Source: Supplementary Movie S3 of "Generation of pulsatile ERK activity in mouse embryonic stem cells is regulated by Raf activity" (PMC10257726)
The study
The authors made mouse embryonic stem cell lines (EKAREV-NLS-EB5) that stably express a nuclear FRET biosensor for ERK activity, and filmed colonies live while adding growth factor or pathway inhibitors.

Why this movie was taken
It tests extra FGF4 on a colony in maintenance medium (serum + LIF, with blasticidin S to remove differentiating cells). Recombinant FGF4 (500 ng/ml) with heparin (1 µg/ml) was added between frames 40 and 41 (clock 02:00 to 02:03). Single panel, confocal; only CFP was excited (405 nm). Each coloured blob is a nucleus, because the sensor is nuclear. Colour shows the FRET(YFP)/CFP ratio, a proxy for ERK activity; no colour key is printed, but blue to red presumably means low to high. The ratio is considered unreliable in dividing cells, whose fluorescence drops. Frames are 3 min apart; the printed clock (h:min) runs from 00:03 to 04:00. No scale bar. The movie was identified from its number and file order; its caption gives no treatment.

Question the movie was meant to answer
Does ERK activity in individual cells differ before and after FGF4 addition, and if so, how?

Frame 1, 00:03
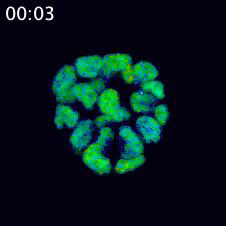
These mouse embryonic stem cells grow as a compact, dome-like colony, and each nucleus carries EKAREV-NLS, a sensor that ERK phosphorylates so that it folds and FRET from CFP to YFP rises. In work on other ES cultures, the cells make their own FGF4, which acts with heparan sulfate on FGF receptors and signals through Ras, Raf and MEK to ERK; ERK then induces phosphatases and Sprouty proteins that restrain the pathway. That signal primes cells to leave naive pluripotency, while LIF, through STAT3, supports self-renewal. Serum and LIF itself can also feed ERK, so the colony should start with some activity already running. The next two hours record that baseline, before a large dose of FGF4 with heparin tests whether the receptors and cascade have room to respond.

About twenty nuclei lie in this optical section, many packed around the colony's rim. Their ratios are mostly low to intermediate, which suggests moderate ERK activity with headroom above it. Cells already differ: a central nucleus, some at the lower edge and a small nucleus tucked inside the upper rim read higher than several neighbours, although all share one medium. Those differences could be stable cell states or moments in fluctuating activity, which a single frame cannot separate. Scattered high pixels at dim nuclear margins are probably noise.

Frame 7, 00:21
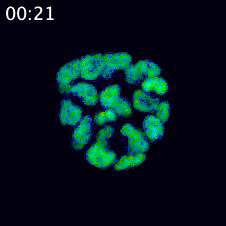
Single cells are firing brief ERK pulses before any FGF4 is added. The central cell's sensor ratio jumped within one 3-min step, stayed high at 00:06 to 00:09, and was near its starting level by 00:18. A smaller nucleus or lobe touching it rose too, while a nearby inner cell began rising at 00:06, peaked around 00:09 to 00:12 and then fell. The small nucleus inside the upper rim, already raised at the start, peaked at 00:06 and was low again by 00:12. Most others stayed low, and the pulsing nuclei kept their interphase outlines, so division is an unlikely cause. At least some of the initial differences were therefore passing moments.

Such abrupt onset suggests a switch-like cascade, ended by phosphatases and fast ERK feedback on upstream components such as SOS and Raf; newly made Sprouty would probably be too slow. The staggered pulses could reflect local ligand release, as in some epithelia, or coincidence.

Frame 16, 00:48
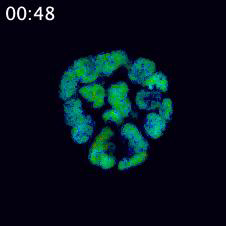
The central cell fires again: its ERK activity surges between 00:33 and 00:39, to the highest level in the colony, and is nearly back to its start by 00:45. If this is the same nucleus as before, as its position suggests, its pulses are about half an hour apart. Its cascade has therefore recovered from the first round of feedback, although two pulses do not establish a rhythm. It keeps a smooth interphase outline throughout, and the small nucleus touching it rises with it both times, so the two may be strongly coupled or parts of one nucleus.

Other cells behave differently. A small cell at the inner edge of the lower-left rim fires its own short pulse at 00:24, eases at 00:27 and is low by 00:33, then flickers weakly. The central cell's inner neighbour climbs more gently from 00:27 and stays moderately raised. Because that rise comes before the central surge, local relay is possible, but the nucleus just below the central one barely responds, so any spread is selective. Most rim cells stay low, perhaps because they receive less trapped ligand, or by chance. The dim nucleus near the right rim is too faint to judge.

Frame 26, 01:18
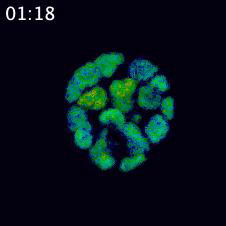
The central cell's inner neighbour turns its gentle rise into a full ERK surge. Its sensor ratio climbs in growing steps from 01:00, peaks at 01:09 as the highest in the colony, drops by 01:12 and is back near its pre-surge level by 01:15, then rises part-way again at 01:18. An accelerating ramp suggests input building toward a threshold in the Ras–Raf–MEK cascade, with feedback probably cutting the peak short; the quick partial return suggests the input persisted. The intact interphase nucleus argues against a division artefact.

The central cell rises only briefly and part-way, at 01:15, and is already easing at 01:18. It dims and changes outline at that moment, so a shift in the optical section may contribute. If it is a real activation, it stays well below the two earlier surges, as expected of input that falls short of a threshold. The neighbour again rose first, which keeps local relay possible, though the cells between and around them do not follow as a wave.

Rim cells are not silent: one at the lower left rises modestly at 01:03 and settles by 01:09. Endogenous signalling therefore remains sporadic and unsynchronised before FGF4.

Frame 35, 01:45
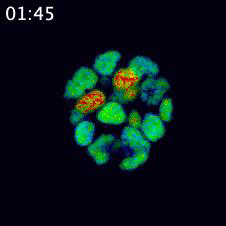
The inner cells now fire strong ERK surges one after another, still without added FGF4. The lower inner cell, the one just below the central cell that barely responded to its surge at 00:36, jumps from a modest level to near the top of the sensor's displayed range between 01:24 and 01:27. It holds there until about 01:36, eases at 01:39 and is much lower by 01:45, so feedback ended this pulse later than the sharp peaks seen before. Its nucleus stays smooth and oval, which argues against mitosis. A cell that ignored earlier pulses can therefore still fire fully, so its earlier silence was not a fixed inability.

As it falls, the central cell and the inner neighbour both surge between 01:39 and 01:45. They flank the cell that fired first, but they follow its onset by nearly 20 min, so relay, shared input or coincidence all remain possible. Two small nuclei nearby rise partly, while most rim cells stay low.

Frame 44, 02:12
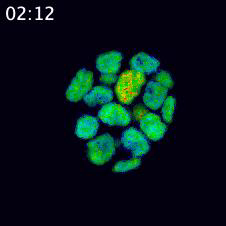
Added FGF4 does not switch ERK on across the colony: about 9 to 12 min after addition, most nuclei remain low. Such a switch should have been visible: single cells still reach far higher ratios, and in another colony filmed for this paper (Movie S2) most nuclei fall together within about 9 min near the 2-h mark. Exposed rim cells also stay low, which argues against slow penetration alone. In ES cells lacking Fgf4, 5 ng/ml of added FGF4 already restores the time spent pulsing to about the wild-type level in serum and LIF (PMC8918804). Endogenous FGF4 may therefore already drive these receptors close to their limit, or feedback may cap the cascade.

Before addition, the two flanking cells fall by 01:57, while the lower inner cell, low at 01:51, fires by 01:54, stays high at 01:57, then declines. This again fits staggered pulses without proving relay.

After addition, the upper flanking cell rises slightly at 02:03, climbs to a moderate peak by 02:09 and holds it at 02:12. This pulse is weaker than the same cell's surge about 24 min earlier, so it could be either another spontaneous pulse or a response to FGF4. Suppression is too early to judge.

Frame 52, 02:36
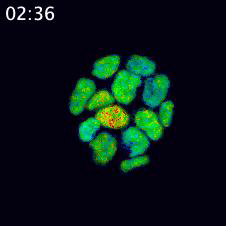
About half an hour after FGF4, ERK still fires in single cells rather than across the colony, so the added ligand has not abolished pulsing either. One inner cell, probably the lower inner cell that fired at 01:54, is low at 02:15, surges by 02:21, peaks at about 02:24 and partly drops at 02:27. It is higher again by 02:33, then eases at 02:36, with an intact oval nucleus throughout. Two peaks about 9 min apart, without a return to baseline, suggest that feedback cut the first short but input persisted. FGF4 could supply that drive, but one cell cannot show it.

The cell touching its upper side stays low until 02:27, then is moderately raised at 02:33 and 02:36, consistent with selective local relay. The upper flanking cell settles to an intermediate level. Several other nuclei are slightly higher by 02:36, but some rim cells remain low, so any shared FGF4 response is small and not yet secure.

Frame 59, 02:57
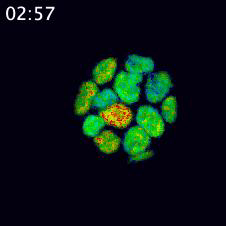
Nearly an hour after FGF4, ERK activity still comes as separate pulses in inner cells. The small cell touching the upper side of the lower inner cell turns its moderate rise into a surge by 02:39, stays high at 02:42 and falls through 02:45. By 02:51 it is back near the level it held before this rise, even with ligand presumably still present, so strong feedback or lost input has shut the pulse off fully.

The upper flanking cell rises modestly at 02:39, surges at 02:48, holds at 02:51 and drops by 02:54. The lower inner cell, low at 02:45 and 02:48, follows one step later: it surges by 02:51, peaks at 02:54 and eases. Its recovery within minutes of its previous pulse favours fast, reversible feedback over lasting receptor loss. The upper cell drops while the lower one is still climbing, so each cell ends its own pulse even if they share a trigger.

Several left-side rim nuclei are higher by 02:57, including one at the lower left that climbs in two steps from 02:51, but upper-right ones stay low. Pulses may be more frequent than at baseline, but inner cells fired in clusters before FGF4 too.

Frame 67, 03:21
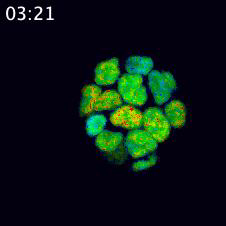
ERK pulses keep passing among the same inner cells more than an hour after FGF4, and the order in which they fire has changed. The lower inner cell settles to an intermediate level by 03:03. One step later the upper flanking cell surges, from a similar level at 03:00 and 03:03 to nearly the top of the displayed range at 03:06. That cell falls by 03:12. The small cell between them fires by 03:15, stays high at 03:18 and is much lower by 03:21, when the lower inner cell rises again.

The upper cell refires about 15 min after its last peak, but the small cell takes over 35 min, so recovery from feedback does not set one common interval. Earlier the small cell fired before the upper one; the reversal argues against a fixed pacemaker, though contact-range relay remains possible.

Most left, lower and right-side nuclei now idle at a somewhat higher ratio than when FGF4 was added, which could be a weak shared response or slow drift. The small rim cell beside the lower inner cell stays low throughout, and upper-right nuclei also remain low. Added ligand therefore still has not equalised the colony; receptor level, feedback or cell state could limit each cell.

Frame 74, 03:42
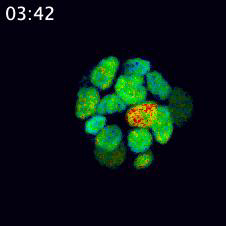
The lower inner cell holds its ERK activity at a partly raised level from 03:21 to 03:30, rises at 03:33, then drives it near the top of the displayed range by 03:36. It stays there at 03:39 and eases by 03:42; this peak comes about 45 min after its 02:54 peak. A long shoulder followed by a jump again suggests input held near a threshold, and its smooth oval nucleus argues against mitosis. The cells touching its right and lower sides stay moderate or low, so contact alone does not pass the pulse on. A similar surge occurred at 01:27, so this one does not reveal an FGF4 effect.

Two rim cells have probably entered mitosis. At the right rim, one compact nucleus gives way between 03:24 and 03:27 to a larger, much dimmer area. Nuclear envelope breakdown would spread the sensor through the cytoplasm in this way, making its ratio unreliable, though a focus change is possible. Just below the lower-left rim nucleus, a second dim area appears at 03:21 and becomes a rounded body as large as a cell by 03:42. Neither pulses while dim. The small left rim cell and upper-right cells remain low.

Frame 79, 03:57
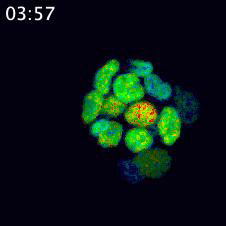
Nearly two hours after FGF4, ERK still pulses cell by cell. The lower inner cell falls to a partly raised level by 03:48 to 03:51, surges again at 03:54 and eases at 03:57. Peaks about 15 min apart without full shutdown suggest persistent input cut back by fast feedback. The small inner cell to its left, probably the one that fired at 03:18, stays low until 03:48, jumps by 03:51, one step ahead of that second surge, and is falling by 03:57. The upper inner cell rises only modestly, so local relay or shared input remains possible but uneven.

Upper-right rim cells stay low, so excess ligand has neither synchronised the colony nor stopped its pulses. Any change in pulse frequency needs counting across colonies.

The colony is also proliferating. At the lower rim, another compact nucleus becomes larger and dimmer by 03:51, probably through nuclear envelope breakdown. The dim lower-left cell and the dim right-rim cell each lose their ratio about 30 min after first appearing dim, at 03:51 and 03:57. In another colony (Movie S2) a dimmed cell makes the same drop after about 35 to 40 min, before two nuclei appear in its place. Here no daughter nuclei have yet reformed, and the falling ratio need not mean falling ERK activity.

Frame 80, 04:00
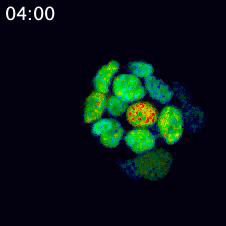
ERK activity ends the movie as it began, divided cell by cell. The lower inner cell is still strongly active at the level it reached at 03:57, somewhat below its 03:54 peak, so this pulse has been trimmed but not switched off. The small cell to its left has meanwhile dropped to a low ratio, completing a pulse of about 9 min. These close neighbours share medium and ligand, so shut-off is probably set inside each cell by phosphatases and feedback. The left rim nucleus is slightly higher along its inner side, a change too small to call a pulse.

Two hours of excess FGF4 have produced no strong, sustained, colony-wide activation. Many left, lower and right-side nuclei do sit modestly above their level at addition, while upper-right cells and the small left rim cell remain low. Receptors already engaged by endogenous FGF4, or limiting feedback, could explain the weak response; one colony cannot exclude a modest change in pulse frequency.

The lower-rim cell remains large and dim, still consistent with mitosis. The right-rim signal has separated into two faint patches about half an hour after it first dimmed, which fits a cell splitting in two, although no bright daughter nuclei are visible yet.

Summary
ERK in these ES cells is driven by FGF receptors through Ras, Raf and MEK, with serum and LIF probably adding input, and is switched off by phosphatases and feedback. Before FGF4, the colony had low-to-moderate activity with brief, unsynchronised pulses, mostly in inner cells: the central cell at 00:06–00:09 and 00:36–00:39, its neighbour at 00:12 and 01:09, both at 01:45–01:48, and the lower inner cell at 01:27–01:36 and 01:54–01:57. Abrupt jumps, sometimes after slow ramps, suggest a threshold; rapid falls suggest fast feedback.

After FGF4 (02:00–02:03), pulses continued without a synchronous surge. The lower inner cell peaked near 02:24, 02:33, 02:54, 03:39 and 03:54, the upper (central) cell weakly at 02:09–02:12 and strongly at 02:48–02:51 and 03:06, and the small cell beside them at 02:39, 03:15–03:18 and 03:51. Meanwhile many left, lower and right-side nuclei settled at modestly higher ratios, while upper-right cells and one small left rim cell stayed low. Three rim cells appeared or became large and dim, probably in mitosis (03:21, 03:27, 03:51).

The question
Partly. FGF4 neither synchronised the cells nor stopped their pulses: most stayed low at 02:12, and at 04:00 a strongly active cell still sits beside low ones. The sensor could have shown a synchronous change, since in Movie S2 of the same paper the typical ratio of a colony falls within about 9 min. What may differ is the baseline. On a scale where the displayed colour range runs from 0 to 1, the median ratio was about 0.31 at 00:48, 0.39 around 01:50, 0.42 at 02:21 and 0.49 by 03:00, then levelled off. The climb therefore began about an hour before FGF4 and at most steepened after it. Drift, bleaching or a changing optical section could contribute, although the median in Movie S1, from another colony, stayed nearly flat for over four hours. Among three tracked inner cells, only the lower one spent more time strongly active afterwards (about 55% of frames against 20%, though it was only partly in the section early on); the other two were unchanged. In Fgf4-mutant ES cells, pulsing rises with FGF4 but 5 ng/ml already restores wild-type levels (PMC8918804), which could explain a weak effect of 500 ng/ml on cells that make their own. Without a vehicle control, more single-cell traces and more colonies, FGF4 cannot be shown to cause the shift, nor can pulse frequency be judged.

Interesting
Large pulses came mostly from inner cells, before and after FGF4. Trapped ligand, crowding or cell state could favour them; I am moderately sure of the pattern here, but large pulses also occur at the edge of the colony in Movie S1, so it may not be general. Tracking whole colonies in 3D, with and without FGF-receptor inhibition, would test it.

Touching inner cells often fired within minutes of each other, but in changing order (02:39–02:54, 03:06–03:21). This could be local relay through shed ligand, shared input or chance; my confidence in relay is low. Other ES cells most often pulse about every 7 to 8 min (PMC8918804), so 3-min frames probably merge or miss some pulses. Faster imaging, comparing timing with shuffled pairs, then blocking ADAM proteases or EGF receptors, or activating Raf by light in one cell, would separate these.

Upper-right cells and a small left rim cell stayed low for nearly two hours of added ligand. They may have fewer receptors, stronger feedback, a different pluripotency state or a later cell-cycle stage, since pulsing is reported to be commoner early in the cycle (PMC8918804); I am fairly sure they stayed low, but not why. Following them to division and staining the same cells for phospho-ERK, FGF receptors, Sprouty, DUSPs and Nanog would test this and check the sensor.

